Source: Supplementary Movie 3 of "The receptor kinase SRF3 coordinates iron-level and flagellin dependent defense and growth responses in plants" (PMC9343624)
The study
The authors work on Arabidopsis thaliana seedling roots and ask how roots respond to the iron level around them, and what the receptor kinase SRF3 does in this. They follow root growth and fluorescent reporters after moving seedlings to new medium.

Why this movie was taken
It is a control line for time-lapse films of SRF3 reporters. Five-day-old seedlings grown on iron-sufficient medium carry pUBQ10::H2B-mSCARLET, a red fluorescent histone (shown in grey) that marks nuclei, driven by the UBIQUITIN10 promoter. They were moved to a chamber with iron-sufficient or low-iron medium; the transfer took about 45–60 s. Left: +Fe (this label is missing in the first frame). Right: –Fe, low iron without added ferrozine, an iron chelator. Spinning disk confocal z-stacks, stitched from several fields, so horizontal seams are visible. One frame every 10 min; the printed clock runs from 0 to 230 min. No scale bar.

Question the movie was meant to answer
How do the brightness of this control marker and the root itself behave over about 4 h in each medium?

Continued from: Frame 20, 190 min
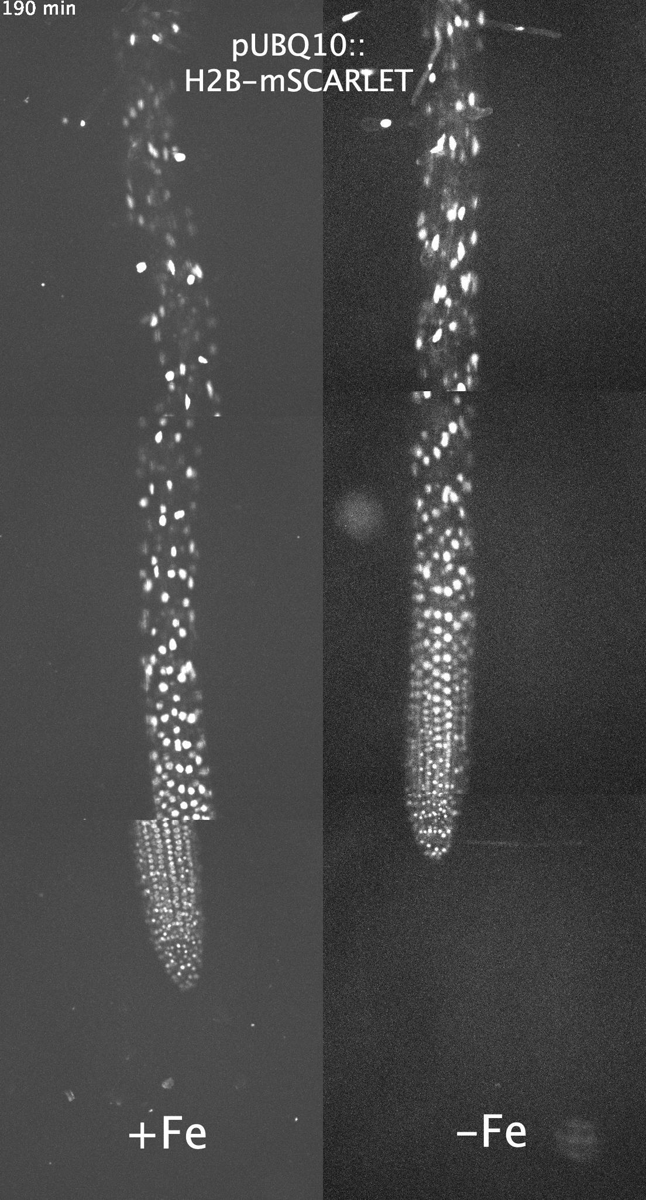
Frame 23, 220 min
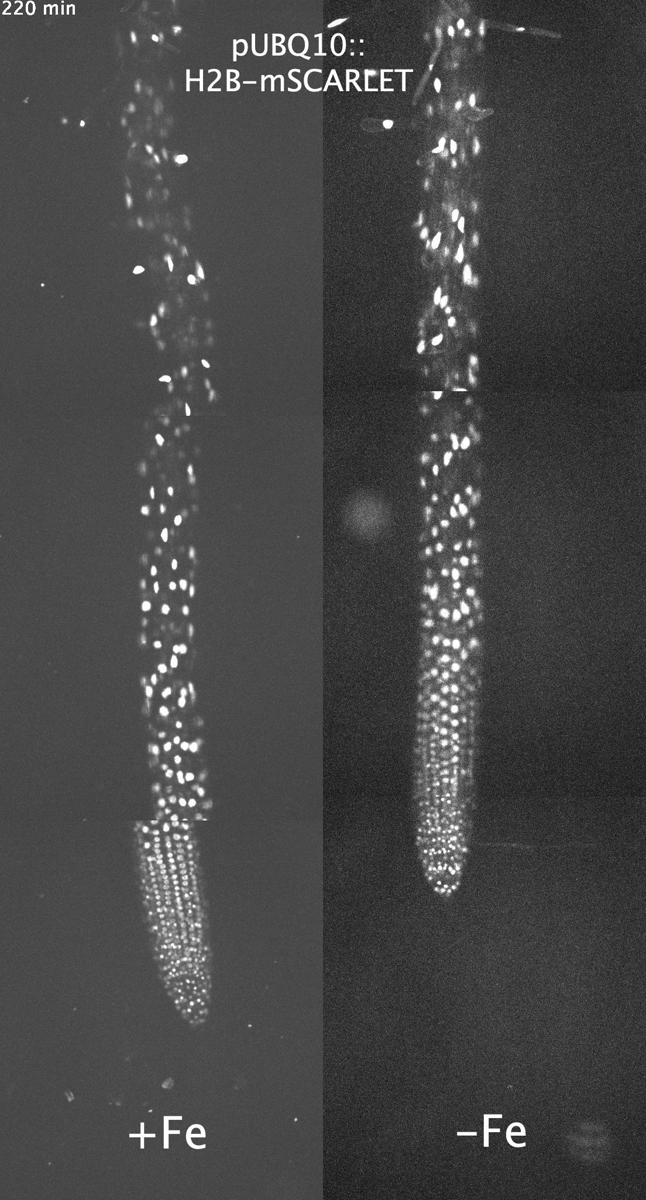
Both roots keep elongating steadily, and after more than 3.5 h low iron has still not visibly slowed this –Fe root. Relative to the fixed line in its medium, the –Fe tip advances at least nine-tenths as far as the +Fe tip, if scales match.

In –Fe, nuclei above the packed files advance about half the tip distance and those at the upper edge of the files about three-quarters, the latter in nearly equal 10-min steps. Cells leaving the meristem are therefore still lengthening, without the stalling expected if wall yielding or turgor were failing. In +Fe, midway nuclei move about two-fifths of the tip distance, while those just above the packed files move almost the full distance.

The tube around one bright nucleus beside mature –Fe tissue now reaches clearly further from the root than it did an hour or two earlier, with the nucleus trailing its end by a roughly constant distance. This fits a root hair growing slowly at its tip; in other work the nucleus tracks the apex at constant distance (PMC13596882). Another bright nucleus nearby lies further out, probably from transport along its hair. H2B-mSCARLET remains nuclear, but the –Fe meristem has become fainter, so its brightness is not strictly constant.

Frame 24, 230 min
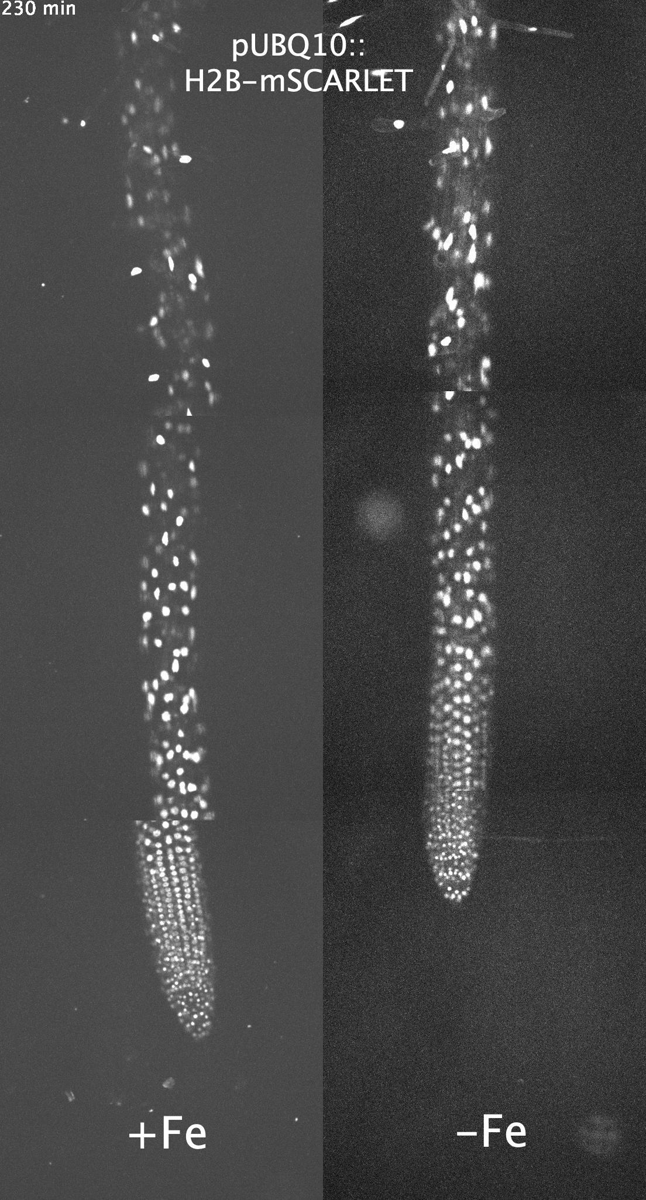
Both roots are still elongating as the film ends, so almost four hours on low iron have not visibly stopped growth. Relative to the fixed line in its medium, the –Fe tip advances about as far as the +Fe tip over these 10 min, if scales match. Its sideways step is shared by the medium marks, so it is not a turn. The +Fe tip has regained part of its early speed, to about seven-tenths of that just after transfer.

Nuclear movement still increases tipward. In –Fe, nuclei where the files begin move about two-fifths of the tip distance and those further down about three-fifths. In +Fe, midway nuclei move about a quarter, and those just above the packed files nearly nine-tenths. Both elongation zones are therefore still expanding.

One nucleus in the +Fe elongation zone moves tipward further than its neighbours, and one higher up, at the root's flank, shifts outward from the axis, probably through transport within their cells. The main –Fe root-hair nuclei hold position.

H2B-mSCARLET stays nuclear and ordered, so there is no general damage, although the –Fe meristem is fainter than mid-film. One root per medium cannot exclude a small or brief growth effect.

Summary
A root grows as cells made in the meristem leave division and take up water, lengthening as their walls yield; this carries the meristem and cap forward. H2B-mSCARLET, built into chromatin, shows this as crowded files of nuclei spreading apart shootward. From 0 to 230 min both roots elongated without stopping, but not at constant speed. The +Fe tip began fast, slowed to little more than half that speed by about 90 min, held there until about 120 min, then recovered to about seven-tenths. The –Fe root began at roughly half the +Fe speed, quickened by about a quarter by 90 min and then stayed steady. In both, mature nuclei barely advanced while the lower meristem moved nearly as far as the tip, placing most lengthening in the zone between. Apparent –Fe retreats, for example before 60 and 180 min, were shared by marks in the medium, and cut-off tips were field seams. Packed files kept their length in +Fe; in –Fe they may have shortened slightly, but fainter labelling makes this uncertain. Labelling stayed nuclear and files stayed ordered. Near mature tissue, probable root-hair nuclei moved independently of their neighbours, and one –Fe hair grew slowly.

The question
The movie answers this partly. Both roots grow throughout. Measured against marks in the medium, the –Fe tip covers about 85% of the +Fe distance between 0 and 230 min, if scales match. Almost all of that difference arises in the first hour, when –Fe covers little more than half the +Fe distance; afterwards the two are nearly equal. One root each cannot attribute it to iron. The paper's wild-type film shows a stronger effect: its –Fe root covers about half the +Fe distance in 4 h, and later work also reports reduced wild-type growth over 12 h of low iron (PMC13666039).

H2B-mSCARLET persists everywhere, but its brightness is not constant. Signal at a fixed distance behind the –Fe tip falls by more than a third from 90 to 230 min, whereas mature –Fe tissue loses little. Mature +Fe tissue dims slightly in its oldest part and by about half nearer the elongation zone, where expansion also thins out the nuclei, while debris in the same +Fe field does not dim. The +Fe meristem looks fainter near a field edge and brightens again away from it. Depth, bleaching and field position could therefore explain much of this, so the control should be quantified per nucleus.

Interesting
1. The rates converge mainly because +Fe slows, not because –Fe recovers. Transfer or imaging may have disturbed +Fe, or its early speed may have been exceptional; the wild-type +Fe film shows no such slowing. I am sure of the slowing, not of its cause. Test: many roots per medium, including a mock transfer and less illumination, tracked in one continuous field.

2. The +Fe tip drifts steadily sideways from 60 to 230 min while debris in its field stays still, and its meristem ends up slanted. This could be gravitropism, touch or unequal expansion between flanks. I am fairly sure of the drift but not of its cause. Test: change the chamber's orientation and compare cell lengths and an auxin reporter on both flanks.

3. Beside mature –Fe tissue, one hair's end extends by about a third of the root's width between 40 and 230 min, and its nucleus follows at a roughly constant distance, as described in other work (PMC13596882); a neighbouring hair does not lengthen. Two +Fe flank nuclei also move outward between 150 and 230 min, probably entering emerging hairs. I am fairly sure of the movements, less sure of hair emergence in +Fe. Test: add a membrane marker, then inhibit actin.

